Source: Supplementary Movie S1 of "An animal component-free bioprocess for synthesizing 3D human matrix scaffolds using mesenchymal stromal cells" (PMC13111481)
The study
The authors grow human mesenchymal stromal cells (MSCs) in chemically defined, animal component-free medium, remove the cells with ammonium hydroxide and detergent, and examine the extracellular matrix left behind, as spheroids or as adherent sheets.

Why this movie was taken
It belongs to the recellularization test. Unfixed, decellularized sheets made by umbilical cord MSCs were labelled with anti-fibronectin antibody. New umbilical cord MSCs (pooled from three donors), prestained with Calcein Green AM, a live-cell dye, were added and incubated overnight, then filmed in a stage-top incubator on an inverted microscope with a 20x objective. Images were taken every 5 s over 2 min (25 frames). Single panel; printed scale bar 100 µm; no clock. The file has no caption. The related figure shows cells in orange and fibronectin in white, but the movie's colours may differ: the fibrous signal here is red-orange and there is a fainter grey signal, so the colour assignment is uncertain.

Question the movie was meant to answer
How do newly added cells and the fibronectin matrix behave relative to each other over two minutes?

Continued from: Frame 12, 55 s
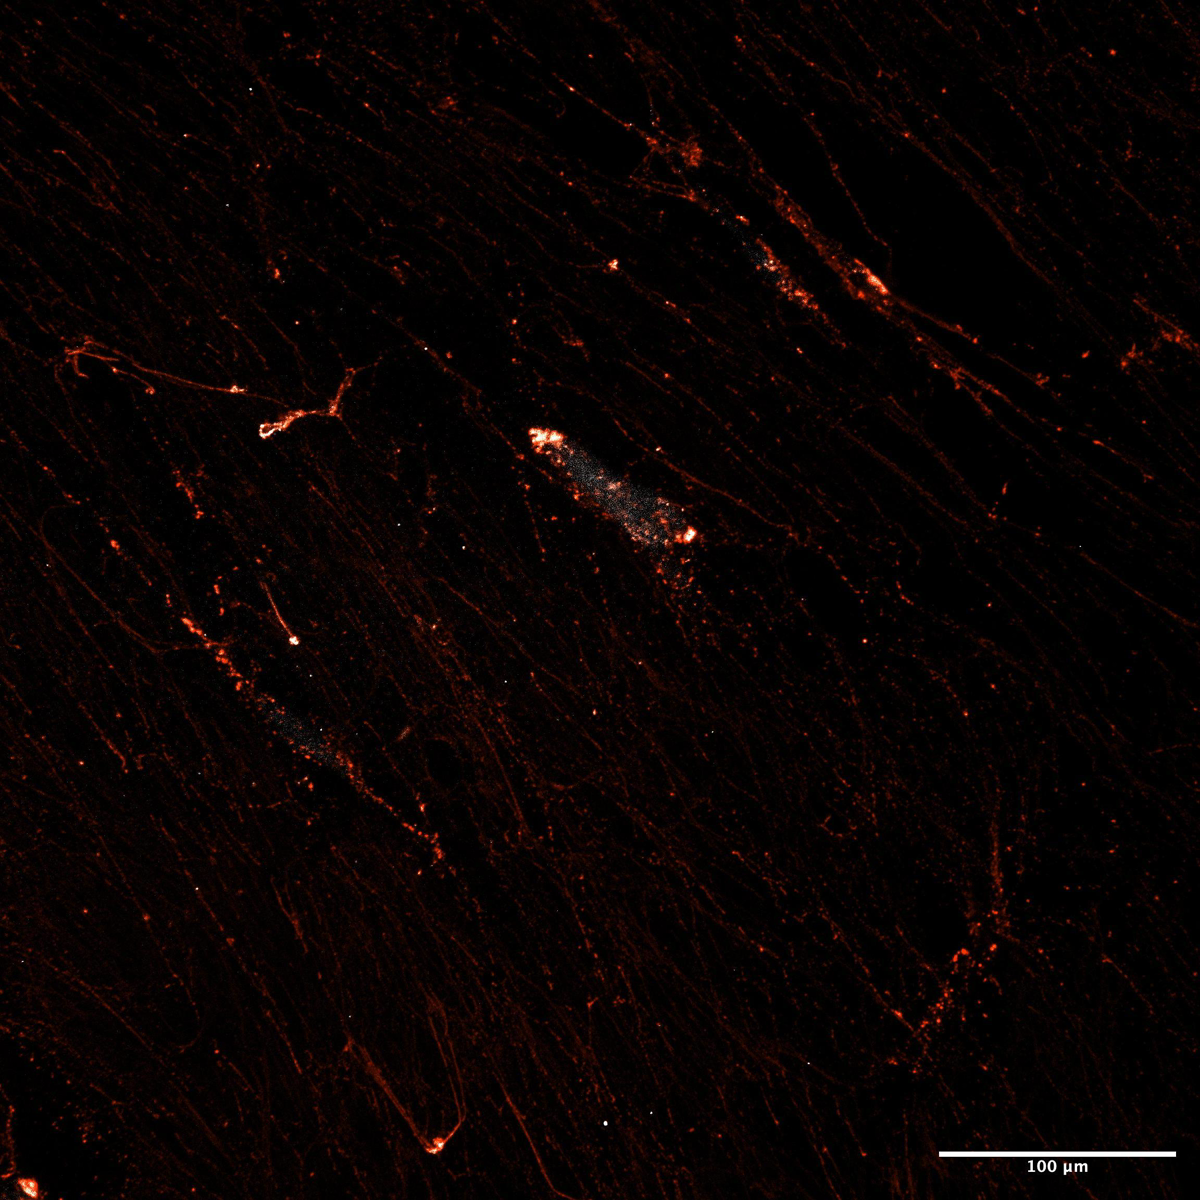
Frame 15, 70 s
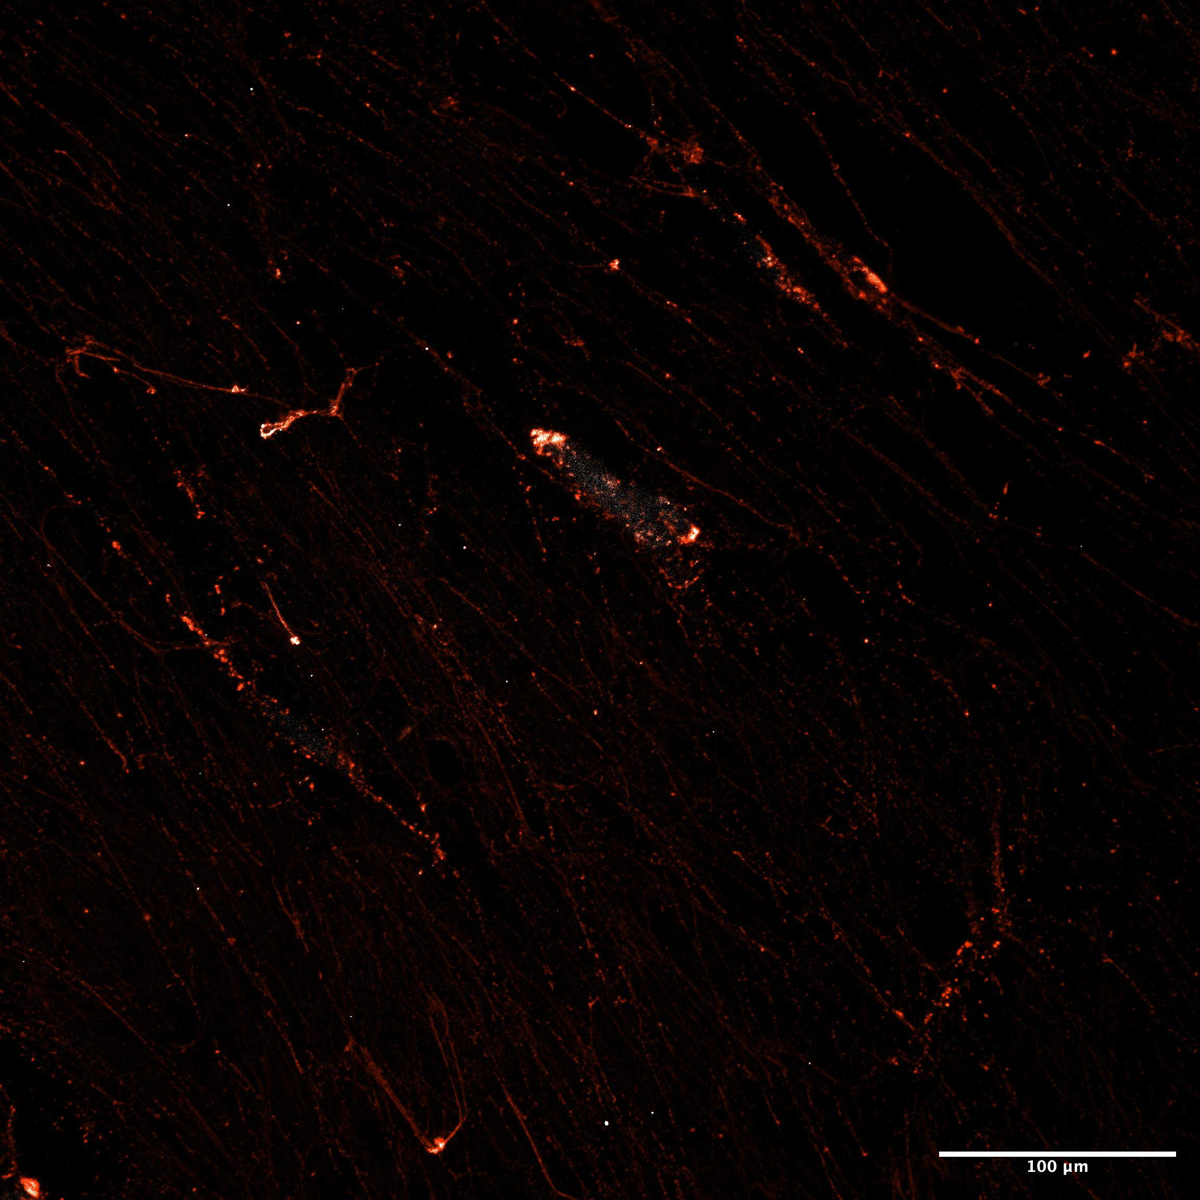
The central MSC has stopped drawing in its broad end and begins to give ground. The fibronectin knot reaches its furthest inward point at about 60 s and by 70 s has moved back out by about 1 µm, opening into a small hook. The cell probably still grips this matrix, because the knot stays attached to the edge. Stretched matrix winning against weakening actomyosin pull would explain the turn, as would renewed edge extension; the movie cannot separate them. The puncta beyond this edge have joined into a nearly continuous arc, which supports a thin, calcein-poor margin gathering them.

The narrow-end cap stops creeping, so contraction has eased at both ends together.

On the right-hand bundle, the dense mass slows to about 1 µm and stops, leaving beside it the dark gap that opened as it slid away. Puncta further along the bundle still move about 3 µm, so the slack is probably being taken up ahead of it. The right-hand MSC's puncta slide another 2 µm along its axis. In the distant branched cluster, clumps cover 3 to 7 µm, the fastest movement in the field. The left-hand MSC's beads shift by only about 1 µm.

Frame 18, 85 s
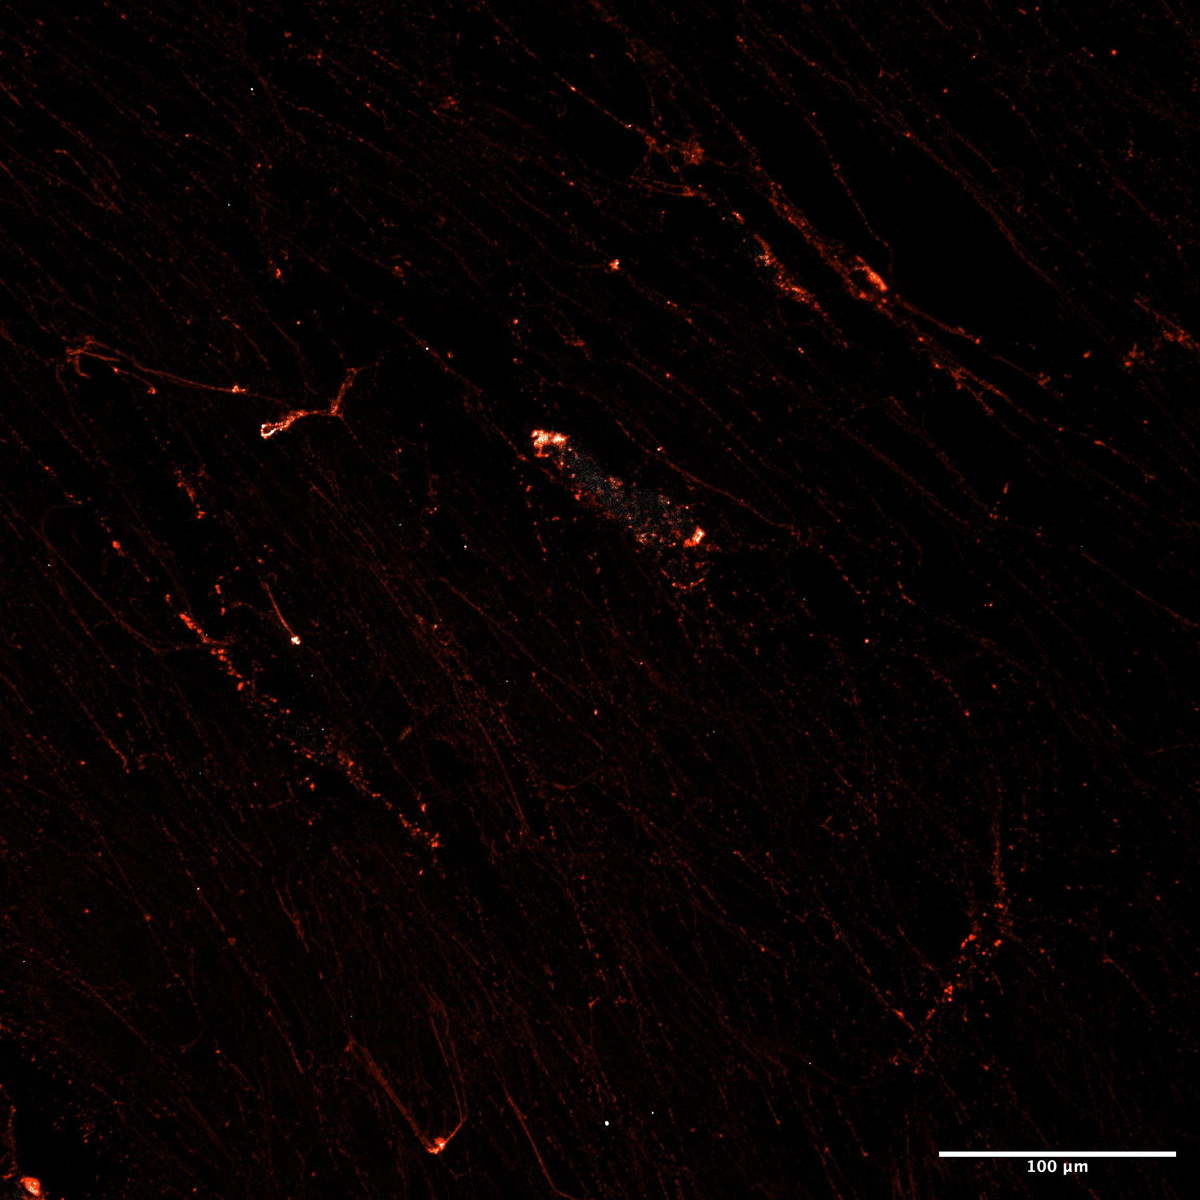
The left-hand MSC lets go at one end. The fibronectin clump at the tip of the tail that points the same way as the central cell's broad end jumps 4 to 5 µm toward the body, all within the last 5 s, while a spot beside it stays put. A small spot beyond it disappears, and some puncta now lie 10 µm or more further up the tail, although they cannot be matched one to one. A snap this quick looks like elastic recoil after an adhesion or matrix link gives way. It favours beads carried on a cell process over beads on an old fibril.

The central MSC keeps giving ground at its broad end. The knot moves about 2 µm outward in small same-direction steps, and its hook closes into a compact block, while the narrow-end cap is still. Partial relaxation of actomyosin, letting stretched matrix pull the knot back, would explain this; renewed edge protrusion carrying it out is the alternative. The arc of puncta beyond it holds its shape.

The dense mass on the right-hand bundle remains stalled. The right-hand MSC's puncta still slide about 1 µm along its axis, and the branched cluster advances 2 to 3 µm.

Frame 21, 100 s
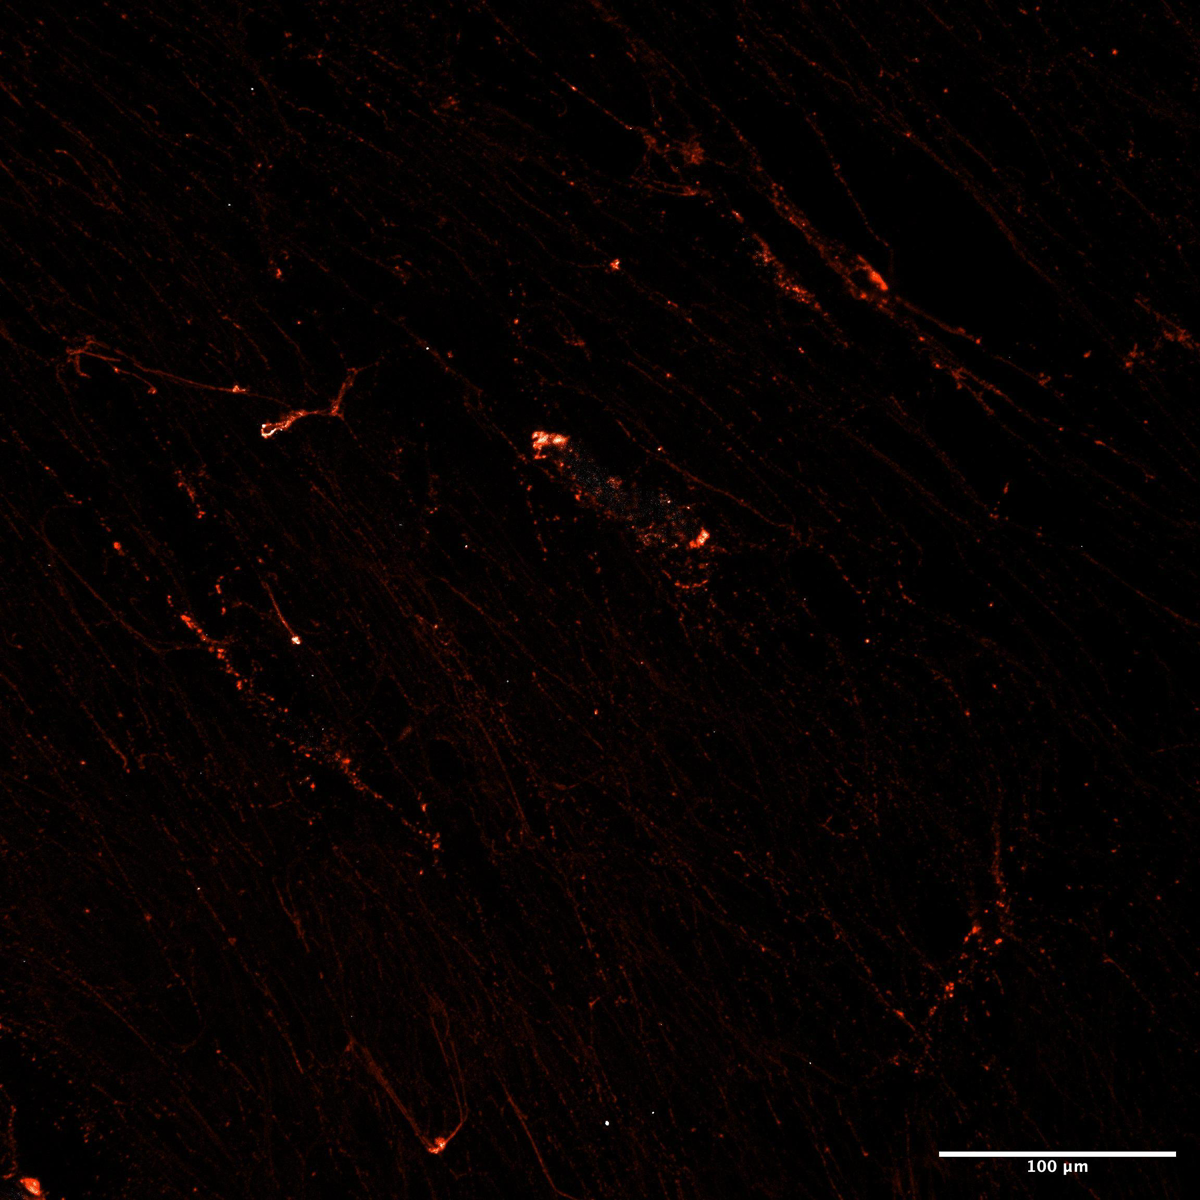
The left-hand MSC is reeling in the tail that let go. A packet of fibronectin puncta runs along it toward the body, covering about 9 µm between 90 and 100 s, while the clump at the new tip stays where the 85 s jump left it. Puncta moving past beads that hold still on the same line are hard to explain by an old fibril shifting as a whole. Recoiling membrane, or material carried inward along a thin process, would fit better. At roughly 50 µm per minute it is faster than ordinary actin flow, which favours elastic recoil slowed by the surroundings, though single puncta cannot all be matched.

The central MSC keeps giving ground at its broad end. Its knot moves almost 2 µm further out in small steps, while the narrow-end cap stays still. The outward trend has now lasted about 40 s, so it is a real reversal, though it recovers only part of the earlier inward travel. Gradual easing of actomyosin tension would explain it, as would slow re-extension of the edge. The arc of puncta becomes more continuous. Calcein dims in all the cells together, so that margin cannot be traced.

The mass on the right-hand bundle stays in place and the right-hand MSC's puncta slow to a stop. The branched cluster still creeps 2 to 3 µm.

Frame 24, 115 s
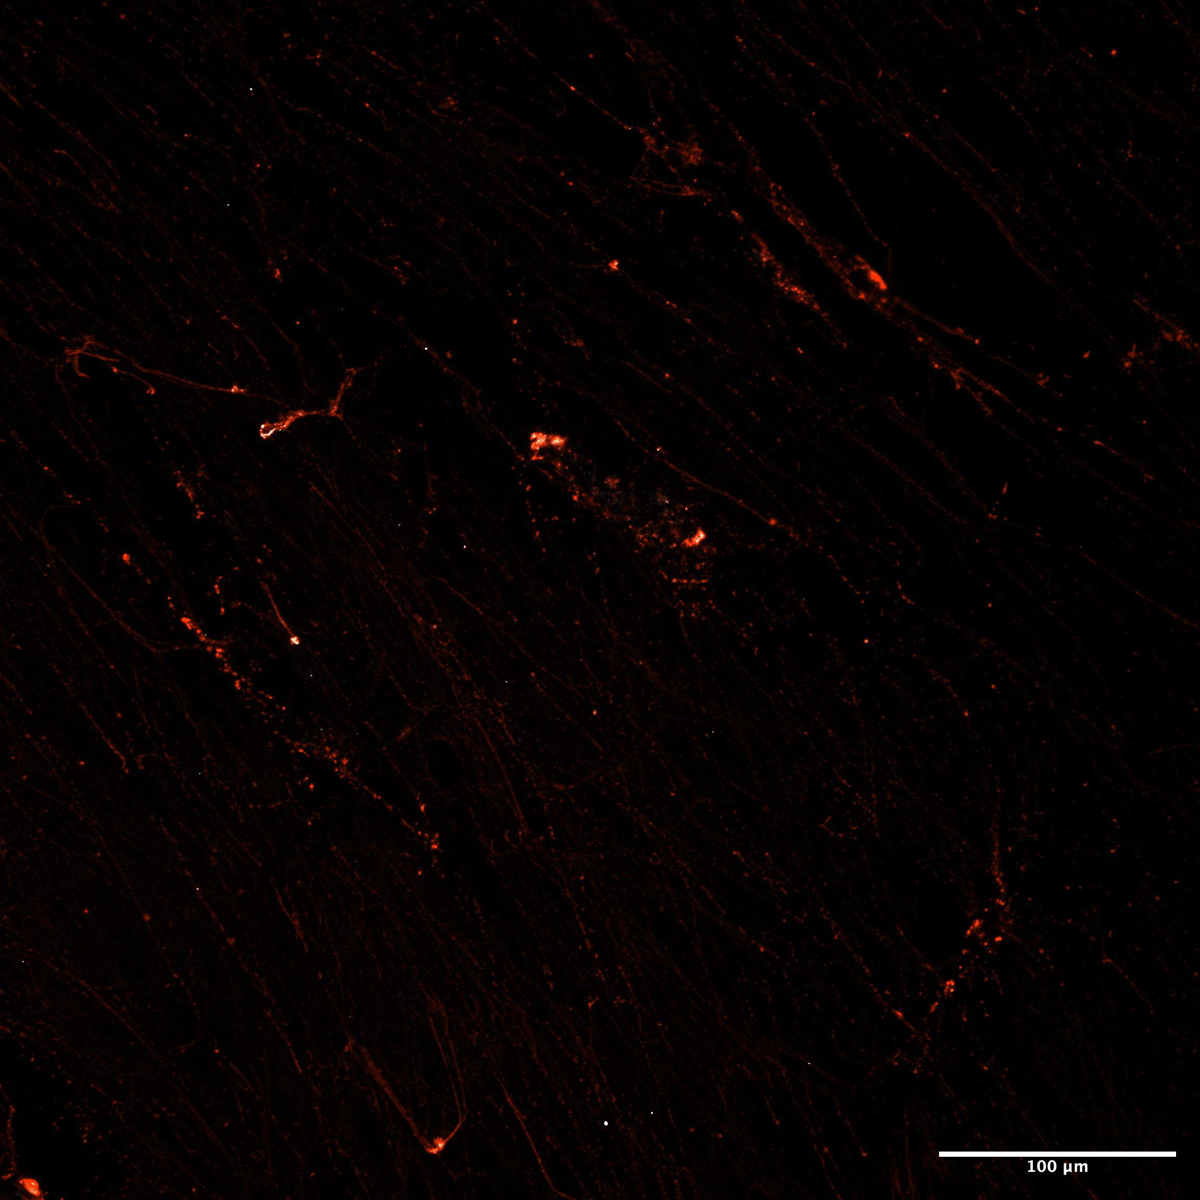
The left-hand MSC is now probably reeling in its opposite tail as well. The outermost fibronectin bead there, at the end pointing the same way as the central cell's narrow end, moves 6 to 7 µm toward the body, slowly at first and then more than 4 µm in the last 5 s. The beads nearer the body shift by no more than about 1 µm. With the other tail's snap at 85 s, both ends have retracted within about 30 s, which strengthens the idea that these beads sit on the cell. At about 50 µm per minute, the last step could be elastic recoil after an adhesion lets go, or transport of a single clump along a process too thin to show calcein. On the first tail, the packet of puncta travels a further 9 to 10 µm and reaches the edge of the cell body, moving more slowly than before.

In the central MSC, the broad-end knot stops moving outward and in the last 5 s edges back by about 1 µm. The arc of puncta beyond it flattens and shifts about 2 µm toward the body. That fits renewed pulling by a thin margin, and weakens simple relaxation as the continuing state.

The narrow-end cap and the mass on the right-hand bundle hold still. The branched cluster keeps creeping, by 2 to 3 µm.

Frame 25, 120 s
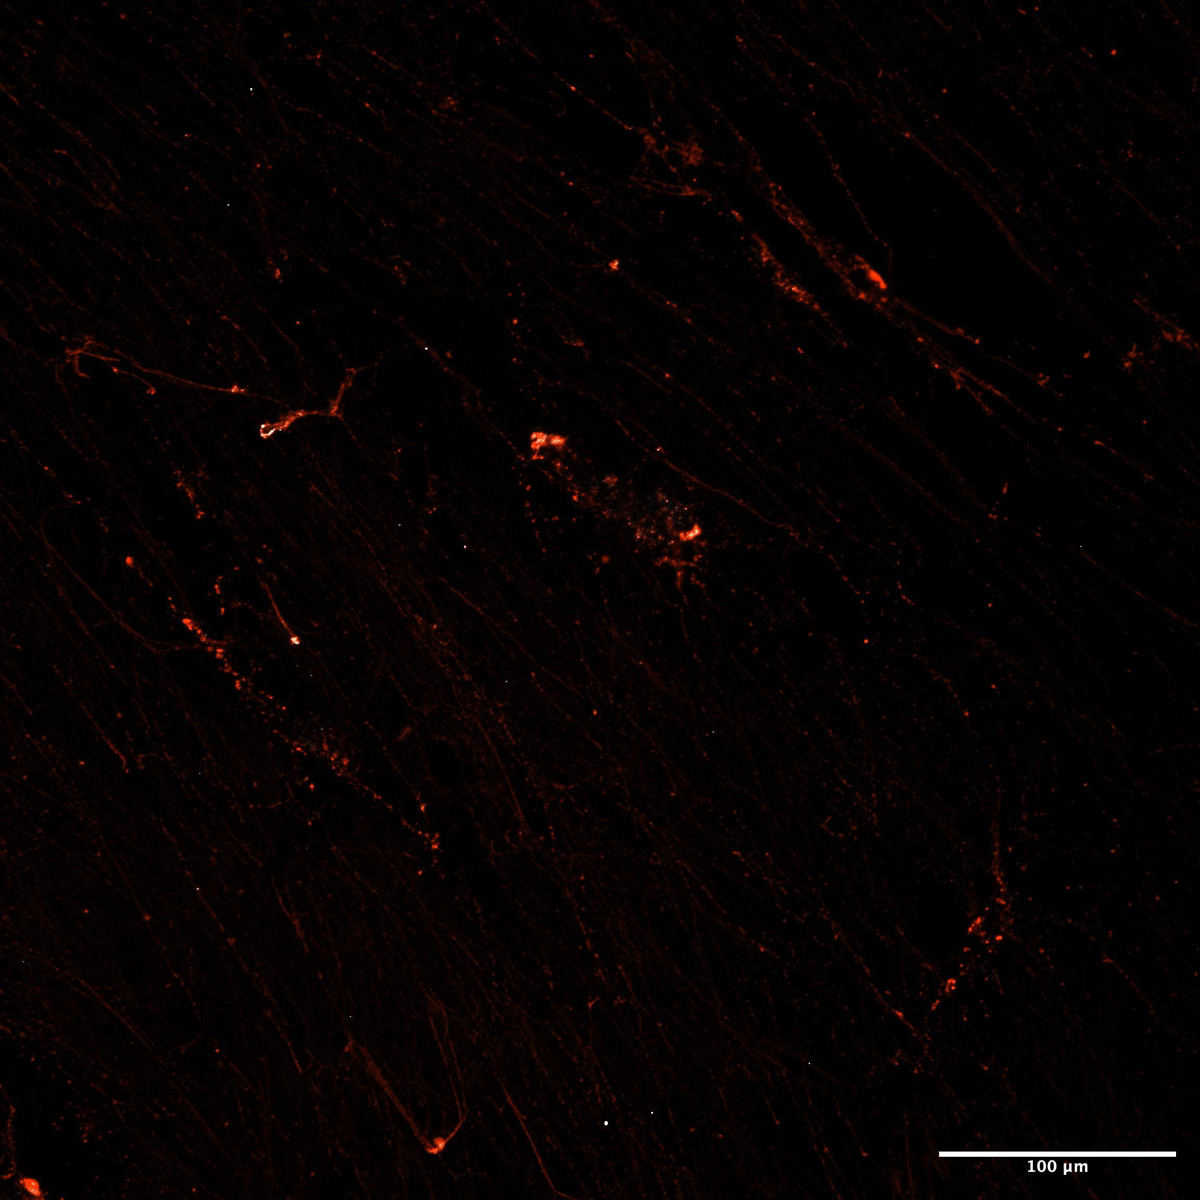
The central MSC, or a thin margin it extends, is reeling matrix in again at its broad end. The fibronectin knot moves about 3 µm toward the body in 5 s, confirming the pull suspected at 115 s. The arc of puncta beyond it gathers into a denser band, apparently about 7 µm closer to the cell, with a short strand now trailing outward from it. Such a jump is too fast for ordinary crawling or steady actin flow. More likely, an outer anchor gave way and the tensed margin collapsed or the matrix recoiled, leaving a thin tether behind, though individual puncta cannot be matched with certainty. This arc had spread outward and assembled over the preceding minute and a half, so its collapse resembles a protrusion being withdrawn.

The left-hand MSC's outermost bead advances another 1 to 2 µm toward the body, continuing that tail's retraction more slowly, and the packet on its other tail moves in by about 2 µm. The branched cluster creeps on by about 1 µm. The narrow-end cap, the dense mass on the right-hand bundle and most fibrils stay put. Over two minutes, fibronectin moves at several separate sites, at different times and often in bursts, while no whole cell clearly leaves its place.

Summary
New MSCs reoccupy fibronectin left by earlier cells, probably gripping it through integrins and pulling with actomyosin. Human MSCs are known to pull on fibronectin fibrils they have assembled (PMC3741624). Fibronectin caps both ends of the central, calcein-filled MSC, and puncta line its neighbours. From 0 to 60 s the central cell's broad-end knot travels about 9 µm toward the narrow end. It then gives back about 5 µm by 100 s and is pulled in again by 4 µm by 120 s. The narrow-end cap creeps inward by 3 to 4 µm, almost all before 55 s, so both ends are probably under tension. An arc of puncta assembles beyond the broad end from about 15 s and collapses inward by about 7 µm in the last 5 s. The dense mass on the right-hand bundle slides about 15 µm by 60 s with the bundle ahead of it, then stops; puncta on the right-hand MSC slide about 8 µm the same way by 100 s. The left-hand MSC retracts one tail from 85 s and the other from about 105 s, its outermost bead moving about 8 µm between 100 and 120 s. In a branched cluster about 250 µm from the central MSC, clumps travel 20 to 27 µm, from the first interval to the last. Most fibrils do not move. Calcein falls by about 90% and fibronectin by more than half without loss of sharpness, so bleaching explains much of the dimming; dye leakage cannot be excluded.

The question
Partly answered. Fibronectin on or near MSCs moves locally, usually toward a cell body or along a process, while most of the fibril sheet stays put and no whole cell clearly leaves its place. The central knot shows this best (25 and 55 s inward, 100 s outward, 120 s inward), supported by both tails of the left-hand cell (85 to 120 s) and the right-hand MSC (40 to 85 s). The movie therefore supports active matrix handling by new cells. It does not show the molecular grip, measure force, or separate surface-bound from internalized fibronectin. The overnight gathering happened before filming, fading calcein hides cell edges, and without a cell-free control passive recoil of the sheet cannot be excluded.

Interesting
First, fibronectin moves furthest where no calcein-filled cell is visible: on the right-hand bundle and in the branched cluster, where clumps move at about 10 µm per minute on average and up to about 25. The movement is certain; the carrier is unknown. Thin processes or dim cells may carry the clumps. A membrane dye and a cell-free sheet would test this.

Second, the central knot reverses direction while an arc of puncta spreads and later collapses beyond it. That could be pulsed contraction against elastic matrix, or a thin margin that protrudes and is withdrawn. I am confident of the reversal, less of its cause. Blebbistatin, or laser-cutting nearby fibrils while imaging actin, could separate pulling from recoil.

Third, both ends of the central MSC and both tails of the left-hand MSC draw inward during filming, and the left-hand tails let go in its last third. This could be normal traction or retraction provoked by light. The latter is speculative, though the strong bleaching shows the light dose was substantial; lower light doses and longer intervals would test it.

